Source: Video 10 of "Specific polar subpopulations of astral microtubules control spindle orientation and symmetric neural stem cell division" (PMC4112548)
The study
The authors image living and fixed tissue from the developing mouse neocortex to ask how astral microtubules and the cortical protein LGN relate to spindle orientation and to the type of division that progenitors make. Live slices are treated with very low doses of microtubule drugs or with solvent.

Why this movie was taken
It is the solvent-only (DMSO) control for a 30 pM nocodazole experiment. It shows a mitotic apical progenitor classed as proliferating (Tis21::GFP-negative) in an organotypic coronal slice of dorsolateral telencephalon from an E14.5 Tis21::GFP mouse. The single grey channel is DNA, stained with the vital dye Hoechst 33342; the chromosome plate is used as a readout of spindle orientation. Angles are measured relative to the apico-basal axis, which is perpendicular to the apical (ventricular) surface. Six frames, 3 min apart, 15 min in total. No clock or scale bar is printed; the scale of the file is not stated.

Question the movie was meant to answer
How is the chromosome plate oriented relative to the apico-basal axis during mitosis, and does its orientation change over time?

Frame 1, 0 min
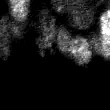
Apical progenitors of the mouse neocortex form a pseudostratified epithelium lining the ventricle, the DNA-free space beyond the nuclei here. Their nuclei migrate with the cell cycle and come to the apical surface for mitosis. There the spindle captures chromosomes and aligns them into a plate perpendicular to its axis. Astral microtubules link the spindle poles to the cortex, where, from other work, the Gαi/NuMA/LGN complex supports a dynein pulling force on them [PMC8566538]. A plate parallel to the apico-basal axis therefore means a spindle lying in the epithelial plane, a division that tends to give both daughters a share of the small apical membrane. This solvent control is meant to show how much the plate moves when astral microtubules are not perturbed.

The best candidate for the dividing progenitor is a central cell near the ventricular edge. Its Hoechst-stained DNA is a dim, ragged mass, drawn out along the apico-basal axis, with small projections toward the ventricle and no smooth nuclear outline. This would fit late prophase or prometaphase, with chromosomes not yet gathered, but a nucleus only grazed by the section could look similar, and no plate angle can be read.

Its neighbour at the ventricular edge has a brighter, broad mass with several dense clumps. That is more likely interphase chromatin, because mouse nuclei carry bright heterochromatin foci, though early condensation is possible. Dimmer, more even nuclei lying more basally are probably in interphase.

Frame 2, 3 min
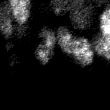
Chromosomes in the central progenitor at the ventricular edge are probably congressing toward a metaphase plate. Its DNA, previously diffuse and ragged, is now brighter and more sharply bounded, a bent, elongated body leaning some 15–20° from the apico-basal axis. This fits prometaphase, when kinetochore microtubules and motors gather captured chromosomes at the spindle midzone. If this is a forming plate seen edge-on, the spindle already lies near the epithelial plane, but the bend makes the angle rough.

The ventricular end of this DNA also advanced toward the surface by about a fifth of the body's length, while neighbouring nuclei hardly moved. The condensing chromosomes may be settling apically as the spindle assembles, or the section may now pass through a different part of them.

The neighbour's DNA remains broad and patchy, like overlapping nuclei with heterochromatin foci.

Nuclei elsewhere also changed in outline, so a focus shift could contribute to the apparent compaction. A persistent elongated bar would support congression.

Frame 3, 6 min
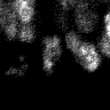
The central progenitor's chromosomes have straightened into a single column lying about 13° from the apico-basal axis, as expected of a plate still forming or just formed. The bend seen at 3 min is gone, and the DNA is slightly longer, with one dense clump left at the ventricular end. It has not tightened into a narrow bar. That does not count much against a plate: in other solvent-treated or untreated progenitors of this study, chromosomes that go on to separate first look like patchy columns, often dimmer than interphase nuclei. Some chromosomes may still be unaligned, or the plate may be tilted out of the section, which would also make it look broad. If it is edge-on, its spindle lies close to the epithelial plane.

The neighbour keeps a broad mass with several separate dense clumps at its ventricular end and a dimmer basal part, which is probably a second, overlapping nucleus. This looks more like interphase heterochromatin than mitotic condensation.

The nuclei moved sideways together and by varying amounts toward the ventricle. The progenitor's advance roughly matches that of its immediate neighbour, so it is mostly slice drift rather than nuclear migration. Faint DNA fragments appearing nearby at the ventricular edge suggest that focus changed too. The lean changed by only a few degrees from 3 min, too little to call rotation.

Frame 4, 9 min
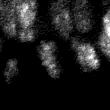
The central progenitor's chromosome plate has rocked across the apico-basal axis: it leaned about 13° one way at 6 min and now leans about 15° the other way, a swing of nearly 30° in 3 min. Neighbouring nuclei did not turn with it, so the slice did not simply rotate. Its spindle therefore probably swings within the cell while staying near the epithelial plane, as dynein pulling on astral microtubules from opposite sides could cause, though no microtubules are visible here. The dense clump at the ventricular end is no longer distinct and the DNA is more even along its length, consistent with the last chromosomes joining the plate. The body is still rather broad, so a plate partly tilted out of the section, or re-sectioned at a new level, could account for some of the change in angle.

The isolated DNA at the ventricular edge has also changed. Its scattered fragments have become one compact, narrow body within about 20° of the apico-basal axis, as an aligned plate would be. Its dimness, and a nucleus newly visible more basally, favour a focal shift over congression. The broad neighbour's clumps now line one flank and still give no reliable angle.

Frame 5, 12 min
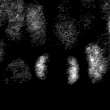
The central progenitor has entered anaphase: its single plate is gone, replaced by two compact, bright, nearly parallel DNA bars at the ventricular edge, each about two thirds as long as the plate was. Neighbouring nuclei shifted sideways and ventrally, and after allowing for that drift the gap between the bars is centred close to where the plate lay, so these are almost certainly sister chromatid sets. Separation began within this 3 min interval, presumably when separase cut cohesin, and the sets are already well apart, presumably pulled by shortening kinetochore fibres and spindle elongation.

Both bars lie within about 10° of the apico-basal axis, and the line joining them is only about 7° off the epithelial plane, so the spindle is nearly planar. The roughly 15° lean at 9 min therefore did not carry through to division; the plate must have swung back before or as the sets parted. Cleavage between them would probably run roughly apico-basally, but membranes and apical inheritance cannot be seen.

The broad, speckled neighbour has not divided and is probably interphase. The dim body at the ventricular edge has widened from a narrow bar into a faint disc; it could be an out-of-focus nucleus or a chromosome plate now seen nearly face-on.

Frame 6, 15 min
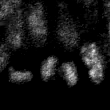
The dividing progenitor has probably moved from anaphase into telophase. Its two sister DNA sets are broader, softer-edged and dimmer than at 12 min, while each keeps about the same total signal and the speckled neighbour stays bright, as expected if chromatin is starting to decondense and nuclear envelopes are re-forming. Their centres have come nearly a third closer, so spindle elongation has probably ended. Most of the approach comes from one set moving inward beyond the drift of nearby nuclei; the other moved only as much as the speckled neighbour beside it, so tissue deformation may contribute. The daughters may be relaxing back together during or after cytokinesis, but no membrane label shows the furrow.

The sets now tilt in opposite directions, by about 20° each, with their basal ends converging. This mirror symmetry means that most of the tilt is not rotation of the whole spindle, and their average direction still follows the apico-basal axis. The line joining them has tipped only slightly, to about 15° off the epithelial plane, leaving one daughter a little nearer the ventricle. The division therefore remains nearly planar.

The faint body beside them at the ventricular edge is now a brighter, compact bar parallel to the surface. It could be another mitotic plate with its spindle near the apico-basal axis, or a nucleus refocused.

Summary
Apical progenitors divide at the ventricular surface, where the spindle aligns chromosomes into a plate perpendicular to its axis. From other work, cortical LGN and NuMA support dynein pulling on astral microtubules to hold the spindle in the epithelial plane, which favours shared inheritance of the apical membrane [PMC8566538]. From 0 to 9 min the central progenitor's DNA changed from a dim, ragged mass to a bent body at 3 min and a straight column by 6 min, its forming or aligned plate. The plate leaned about 13° one way at 6 min and about 15° the other way at 9 min. By 12 min it had separated into two compact, nearly parallel sister sets, so anaphase began between 9 and 12 min. By 15 min the sets were broader, dimmer and nearly a third closer, probably in telophase. The spindle, its pulling machinery, the membranes and the furrow were not labelled; their roles are inferred.

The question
Largely answered for this cell. The plate stayed within about 20° of the apico-basal axis, so the spindle was nearly planar, but its orientation did change. It leaned some 15–20° one way at 3 min (bent, so rough), about 13° the same way at 6 min and about 15° the other way at 9 min, a swing of nearly 30° in one 3 min interval. By 12 min both sister sets lay within about 10° of the axis, so the last lean did not persist into anaphase. The earlier angles carry some uncertainty because the DNA was broad and drift and refocusing altered its outline. At 15 min the sets tilt oppositely, so they do not show whole-spindle rotation; the line joining them tipped only from about 7° to 15° off the epithelial plane. One control cell sampled every 3 min can miss faster rocking and cannot establish the normal range.

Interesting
1. The sister DNA sets approached each other between 12 and 15 min. One set did most of the moving; the other only kept pace with the nucleus beside it. The daughters may recoil as the spindle disassembles, or tissue may press on them. I am fairly sure of the approach in this section, less of its cause. An untreated progenitor in the same study (Video 1) shows a smaller approach, about a tenth, after separation. Membrane and tubulin labels with z-stacks would test it.

2. The sets tilted in mirror image, basal ends converging. The furrow in these cells is known to ingress from basal to apical, forming the midbody at the apical membrane [PMC9603694], so the uneven furrow could shape the daughters this way. Confidence is low to moderate. Imaging anillin or myosin with DNA, then perturbing furrowing, would test this.

3. A neighbouring cell's DNA was a narrow body within about 20° of the apico-basal axis at 9 min, a faint disc at 12 min and a bar parallel to the surface at 15 min. One plate may have turned, passing through a face-on view, or different nuclei may have entered focus. Confidence in rotation is low. Faster three-dimensional imaging with centrosome labels would distinguish these.

